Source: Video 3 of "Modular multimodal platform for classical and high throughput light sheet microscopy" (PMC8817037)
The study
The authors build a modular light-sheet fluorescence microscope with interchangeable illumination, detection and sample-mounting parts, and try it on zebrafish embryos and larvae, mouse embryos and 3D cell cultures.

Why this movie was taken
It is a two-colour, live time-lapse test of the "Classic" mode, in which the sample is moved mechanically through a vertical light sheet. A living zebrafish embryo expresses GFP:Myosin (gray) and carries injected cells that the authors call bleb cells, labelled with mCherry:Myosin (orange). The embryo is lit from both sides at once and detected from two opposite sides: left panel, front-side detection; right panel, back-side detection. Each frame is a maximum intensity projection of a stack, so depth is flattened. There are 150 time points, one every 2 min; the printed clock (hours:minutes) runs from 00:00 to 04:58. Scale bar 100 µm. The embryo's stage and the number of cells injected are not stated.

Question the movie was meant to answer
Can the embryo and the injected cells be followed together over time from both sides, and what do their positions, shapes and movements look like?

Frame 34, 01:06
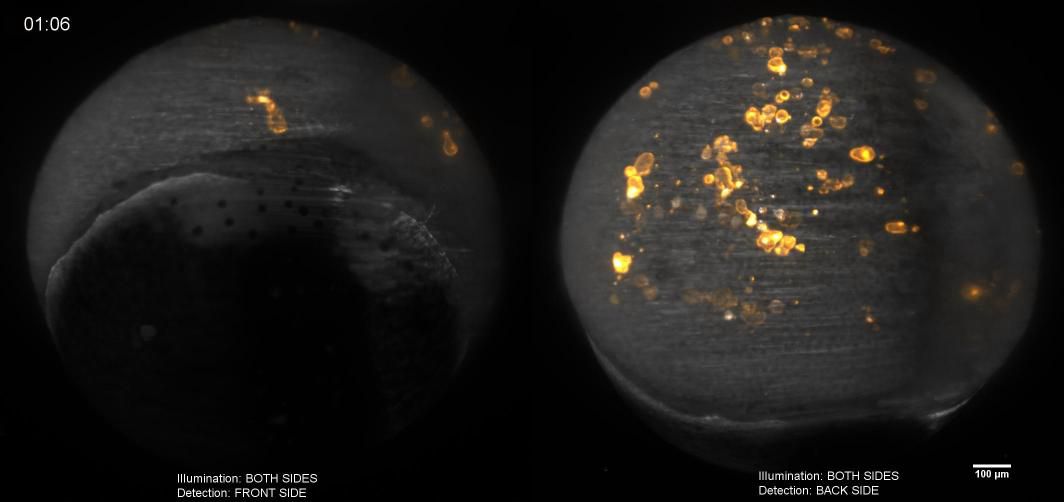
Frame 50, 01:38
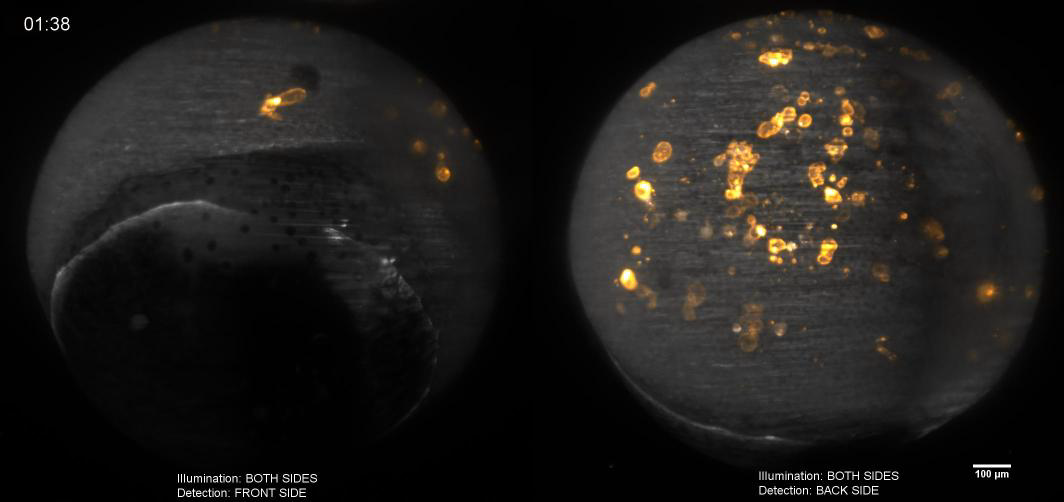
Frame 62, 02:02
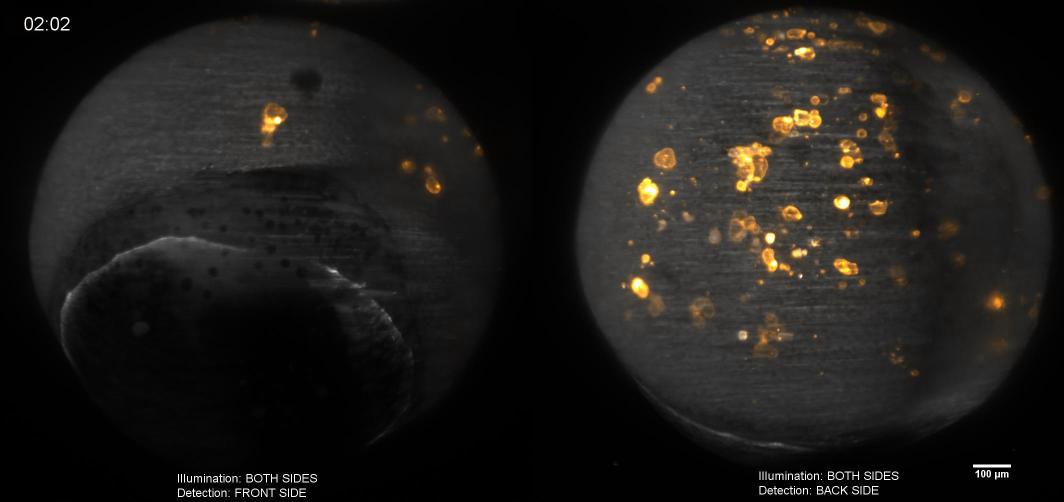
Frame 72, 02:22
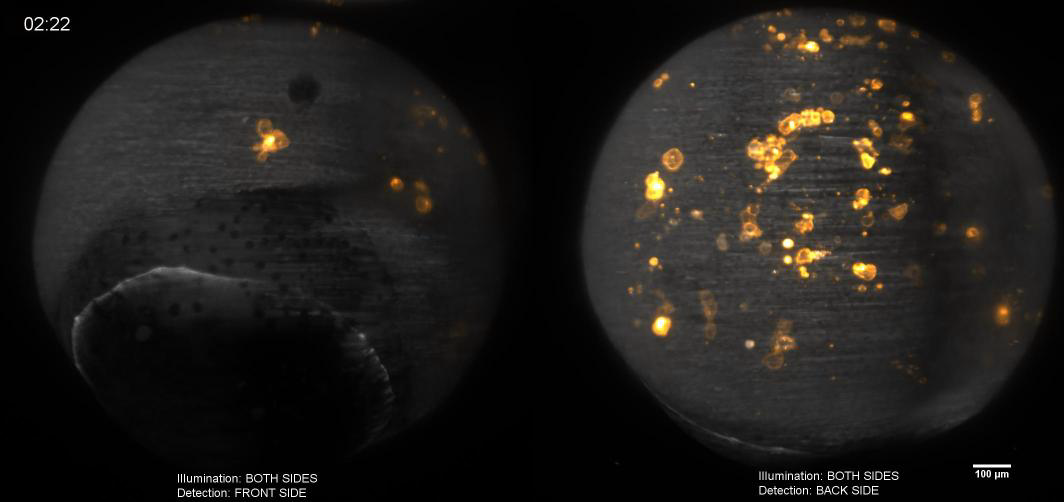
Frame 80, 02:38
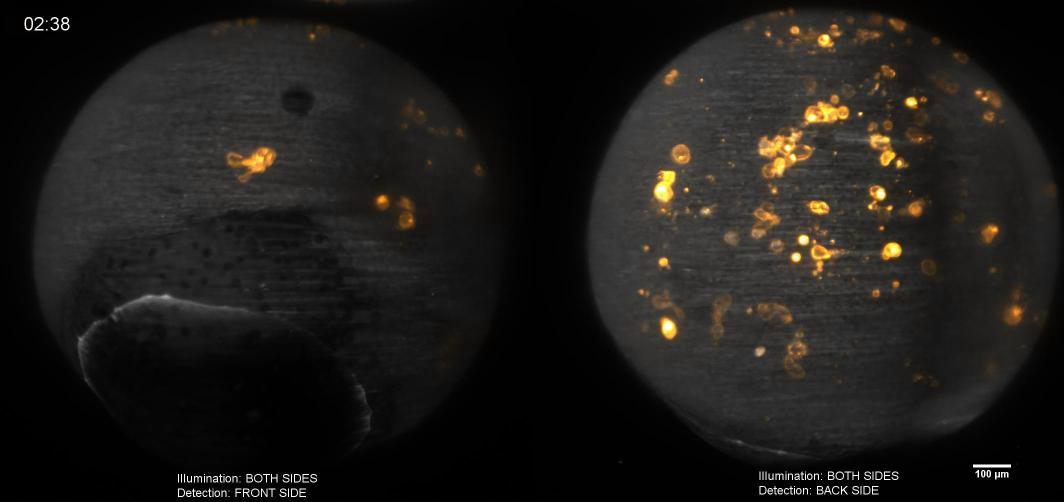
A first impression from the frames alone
The inner tissue edge lags the margin widely, and only on the front face. Seen: the dark band behind the front margin widens strongly until about 03:00, holds, then fills by about 04:42, latterly from its sides. No comparable band is evident in the back view. Inference: deep cells lag the surface layer and yolk syncytium on one side of the embryo. Weak coupling between layers is one explanation. Another is regional evacuation, with deep cells converging away from this side so the band marks a body-axis difference. Axis tilt may hide an equivalent band at the back.

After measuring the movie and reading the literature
Inner cells trail the spreading fish-embryo skin
While the outer sheet of this zebrafish embryo closes over the yolk, the inner cells trail behind it on both faces seen, not only the front; such a gap is already published for normal embryos, and whether it truly differs between faces is untested beyond one embryo.

What speaks against the finding comes first: the band is not confined to the front, and no test available here links it to a body axis.

During zebrafish epiboly three layers travel over the yolk: the surface enveloping layer, the yolk syncytial layer joined to its rim, and the deep cells between them. That deep cells may trail the rim is established knowledge.

The front band is real. Its animal border is a sharp edge of textured tissue, its vegetal border the bright myosin ring. It holds 35-36 crisp dark spots against 4-5 in tissue above, which argues against hidden, scattered deep cells. The spots look like nuclei; without a marker that is inference. Measured on a sphere, the band grows from about 5 degrees at 00:38 to 15-21 at 03:00 and 22-25 at 03:34, depending on method, then closes, leaving traces at 04:42.

The back has a matching band: 7.6-10.9 degrees in 10 of 10 sampled frames up to 02:22. A null test supports it: the trough falls to 0.52-0.65 of tissue in five frames with the band, but only 0.85-0.99 in late frames or mid-tissue. Spots there are few (0-5 per frame, none above). It is easily missed because the vegetal pole tilts 26-33 degrees toward the front camera, foreshortening the back margin. Back is wider than front at 00:38-01:22, about equal at 01:38, narrower at 01:50-02:22. Later the back margin sits at the limb, so the front's peak has no partner measurement.

A gap appears in both other epiboly movies. Video 2 shows it on both faces (front 15-20, back 11-16 degrees in three usable frames of five). Video 1 shows it by eye in front.

The source paper uses this movie as an imaging demonstration; Fig. 3 and Supplementary Figs 1, 5 and 11 neither show this embryo nor measure a lag. The nearest paper, PMC2700972, reports wild-type coverage of 89% by surface layer and 83% by deep cells, by my conversion 10-11 degrees. PMC12132318 quantifies separation over time in wild type.

What is left is the late front excess in one embryo. A body-axis difference is possible, but there is no dorsal marker, and my flow test gave signs opposite to a ventral front that tilt alone could produce. Weak coupling after injection is not needed: closure completes and Video 2 has similar gaps. The printed scale bar also looks wrong.

Verdict: a real, ordinary deep-cell lag on both faces, with an unproven late asymmetry.

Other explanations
1. A body-axis difference or regional evacuation widens the front gap late (about 25%, as a modifier). For: front wider at 01:50, 02:02 and 02:22. Against or missing: no axis marker; back unmeasurable later. Flow test came out the wrong way for a ventral front: convergence on the front (du/dx -0.009 to -0.007 per 6 min), divergence at the back (+0.006, +0.011, then about 0), whereas PMC8481280 reports ventral expansion. But axis tilt predicts the same signs and the measured area included band, so it decides nothing.
2. Weak layer coupling from injection or handling (about 10%). For: adhesion-defective embryos show larger gaps. Against: back of wild-type size, closure completes, Video 2 (not described as injected) has similar gaps. No uninjected sibling exists.
3. Deep cells present but dimmed by scattering (under 3%). Against: crisp edge and spots, moving edge in kymograph.
4. Limb shading makes the back band (about 5%). Against: null test. For: few spots there.

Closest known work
Nearest: PMC2700972 (opened, passages): EVL and deep-cell margins and their distance measured in wild type and EpCAM mutants. Same: the gap in normal embryos, of about the back's size. Differs: no front-back comparison in the passages read.
PMC12132318 (opened, passages): EVL-deep cell separation over time, wild type N=7 and dachsous mutants. Same: gap over time. Differs: not split by face in the passages read; wild-type values not given in them.
PMC8699034 (opened, passages): deep-cell delay in Lurap1 mutants, both margins measured in wild type.
PMC3008747 (opened, passages): cofilin morphants show a DEL-EVL gap; controls coordinated.
PMC8481280 (opened, passages): dorsal compaction, ventral expansion; no deep-edge lag.
Left as new: only the possible late front-back difference, in one embryo.

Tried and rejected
Flow test for dorsal versus ventral: confounded by tilt and fixed stripes. Unseeded back detector caught yolk or caption, false 15-25 deg values; replaced. Video 2 detector failed at frames 17 and 20. Micrometre widths from the printed bar rejected. Late frames show no readable axis. Cannot be run here: 3D deep-cell map, dorsal marker, uninjected siblings. Eight searches found no map of the lag around the circumference; not proof of absence.

